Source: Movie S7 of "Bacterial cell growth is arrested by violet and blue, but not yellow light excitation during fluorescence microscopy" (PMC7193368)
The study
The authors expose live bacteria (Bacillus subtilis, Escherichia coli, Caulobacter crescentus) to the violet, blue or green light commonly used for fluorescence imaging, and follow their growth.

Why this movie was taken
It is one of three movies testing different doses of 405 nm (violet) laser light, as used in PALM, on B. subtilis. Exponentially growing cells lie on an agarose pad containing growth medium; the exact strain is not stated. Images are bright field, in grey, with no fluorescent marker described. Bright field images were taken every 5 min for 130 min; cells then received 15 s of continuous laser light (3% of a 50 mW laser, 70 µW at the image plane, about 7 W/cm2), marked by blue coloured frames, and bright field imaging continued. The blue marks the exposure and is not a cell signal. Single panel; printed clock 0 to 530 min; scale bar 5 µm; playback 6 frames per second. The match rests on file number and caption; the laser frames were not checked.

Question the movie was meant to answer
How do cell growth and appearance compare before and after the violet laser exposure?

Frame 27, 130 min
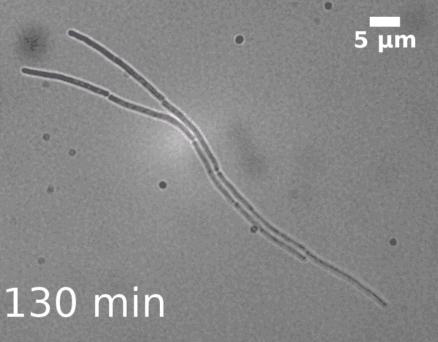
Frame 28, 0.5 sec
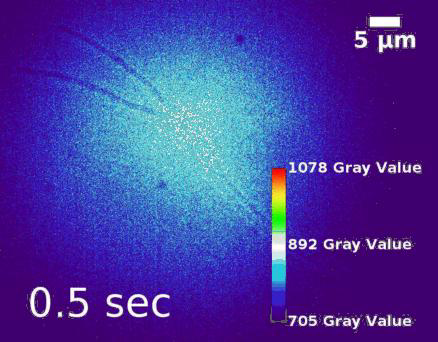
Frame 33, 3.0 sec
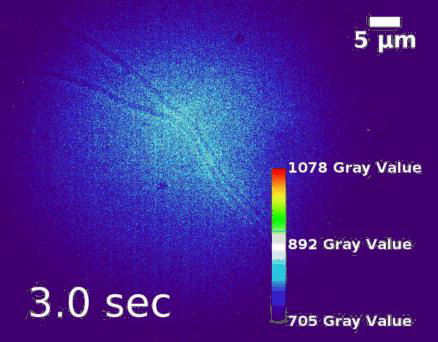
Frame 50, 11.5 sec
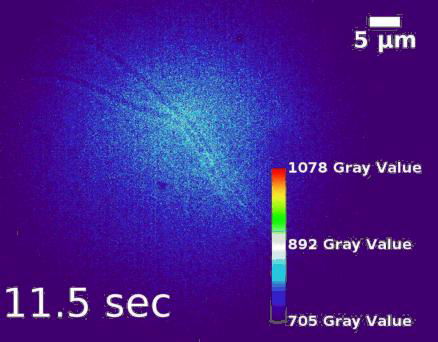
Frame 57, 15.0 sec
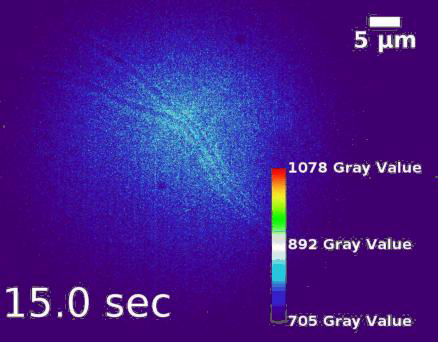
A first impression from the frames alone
Cells across a steep light gradient all stop growing within the same few minutes. The chains grew with a doubling time near 50 min until just before the pulse, then gained only about 2% by 150 to 160 min and nothing more by 220 min. The glow recorded during the pulse had roughly halved 15 µm from its centre and was faint beyond 25 to 30 µm, yet the outer cells arrested with the middle ones, so arrest does not follow local light. Either the lowest dose already saturates the response, or a diffusible agent such as peroxide from the illuminated medium evened out the damage. Camera glow maps dose only roughly, so the true gradient may be shallower.

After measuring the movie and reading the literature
Violet pulse stops all measured chain segments together
After a 15-second violet laser pulse, all eight measured segments of two bacterial chains stopped growing at about the same time, but how steeply the light fell along the chains cannot be told, because the image scale hides the zero level.

The test that would decide the steep-gradient claim, a beam profile or the camera's zero level, cannot be run from these files. What can be tested is growth along the chains, and that part holds.

Two chains of B. subtilis lengthened with a doubling time of about 52 minutes (95-130 min). After the violet pulse they added about 1.8% by 160 min and no more by 195 min; undisturbed growth would have added about 39% in 25 min. All 8 of 8 segments, with midpoints 3 to 40 µm from the glow peak, gained only 1.0-2.2%, without relation to distance (rho 0.21, p 0.61, few points). Frames are 5 min apart, so smaller timing differences are untested.

S8, at about one sixth of the total dose, shows the same lack of a distance trend in 12 cells or chains, which gained 17% in 30 min; one small cell continued to +28%. In S9, at about one thirtieth, 3 of 3 segments grew 35-44% in 30 min. An earlier automatic track lost two of these; the traced values replace it.

The light did fall outward, but the first reader overstated how well this is known. Above the display floor of 705 the glow is 67% at 15 µm and half at about 21 µm. Beyond about 33 µm it enters the lowest display colour; a clipping-corrected estimate shows it still falling at 40 µm. The meaning depends on the unknown zero. Laser frames in S8 and S9 read near 208 grey, so 705 is probably not zero; with that zero about 80% of central light would remain at 33 µm. This assumes equal camera settings, which are not stated.

The best explanation is direct damage above a threshold everywhere measured. The source paper already reports the arrest and the threshold and prints this movie in Fig. 3a. The evidence against is real: with the steepest fit, the 40 µm segment would receive about 2-4 J/cm2, near the dose tolerated at the S9 centre, and outer S8 cells about 3 J/cm2. Then a diffusible agent would be attractive. ROS-borne harm is known in blue-lit biofilm, while non-imaged yeast neighbours are reported to divide normally.

Seen: uniform arrest in one S7 field and one S8 field. Untested: its cause, the beam, and cells outside the light. New relative to the paper is only the position analysis. A measured beam and unlit cells, with and without catalase, would settle it.

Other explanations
1. Diffusible agent (peroxide from illuminated medium or cells). About 15%. For: would give flat arrest, and fits S7 and S8 if the beam is steep; unlit biofilm bacteria can be killed by ROS in blue-lit supernatant (PMC6598489). Against: needs the unproven steep beam; PMC4611486 cites yeast whose non-imaged neighbours divided normally. The needed tests (catalase, unlit cells in view) do not exist in these movies.
2. Non-light cause at the same moment (crowding, drying, nutrients). About 5%. Against: timing at the pulse, repeat in S8, growth in S9, triplicates in the paper.
3. Signal or shared contents along a chain. About 3%. Against: separate cells in S8 arrest too.
4. A gradient in arrest time shorter than 5 min can coexist with any of these and is untested. The remaining 12% is for causes not listed or mixtures.

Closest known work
Nearest: PMC7193368 (source, opened). Same arrest, same movie, same threshold idea. Left as new: only the per-segment comparison with position, 8 of 8 segments equal within about 1%.
PMC7718758 (opened, passages): yeast growth inhibition follows cumulative dose with a no-effect level; other organism, no within-field gradient.
PMC4611486 (opened, passages): super-resolution photodamage in mammalian cells with a flattened beam (6-12% centre to edge), sharp damage edges, cited normal non-imaged yeast neighbours.
PMC6598489 (opened, passages): blue-lit P. gingivalis supernatant harms F. nucleatum through ROS, at 146 J/cm2 in biofilm.
PMC11111507 (opened, passages): 405 nm inactivation by irradiance; the passages returned do not address position.
PMC2869222 (not opened, abstract only): light-dose limits in microscopy.

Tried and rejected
Gaussian fit with free baseline: its baseline is the clipped floor, so kept only as the steepest case. Censored-pixel estimate: extends the fall to 40 µm but gives implausible values in the bright centre (about 806 where the direct mean is 840), so used only near the floor. Glow-fade intercept of 610-630: affected by clipping and assumes equal fading everywhere. S9 automatic tracking: free chain +30%, but left and inner segments appeared unchanged (+1%, -3%) because tips were lost among neighbours; hand landmarks with traced paths gave +44%, +40% and +35%. S8 central chain: halves swapped a landmark and were merged; weaker matches (0.61-0.73) affect three S8 objects. Arrest times in S7 and S8 were not compared because the gap between pulse and first frame is unknown; S8 cells gained about 10-13% in the first 10 min, so arrest there is not instantaneous. The 445 nm movies were not opened.

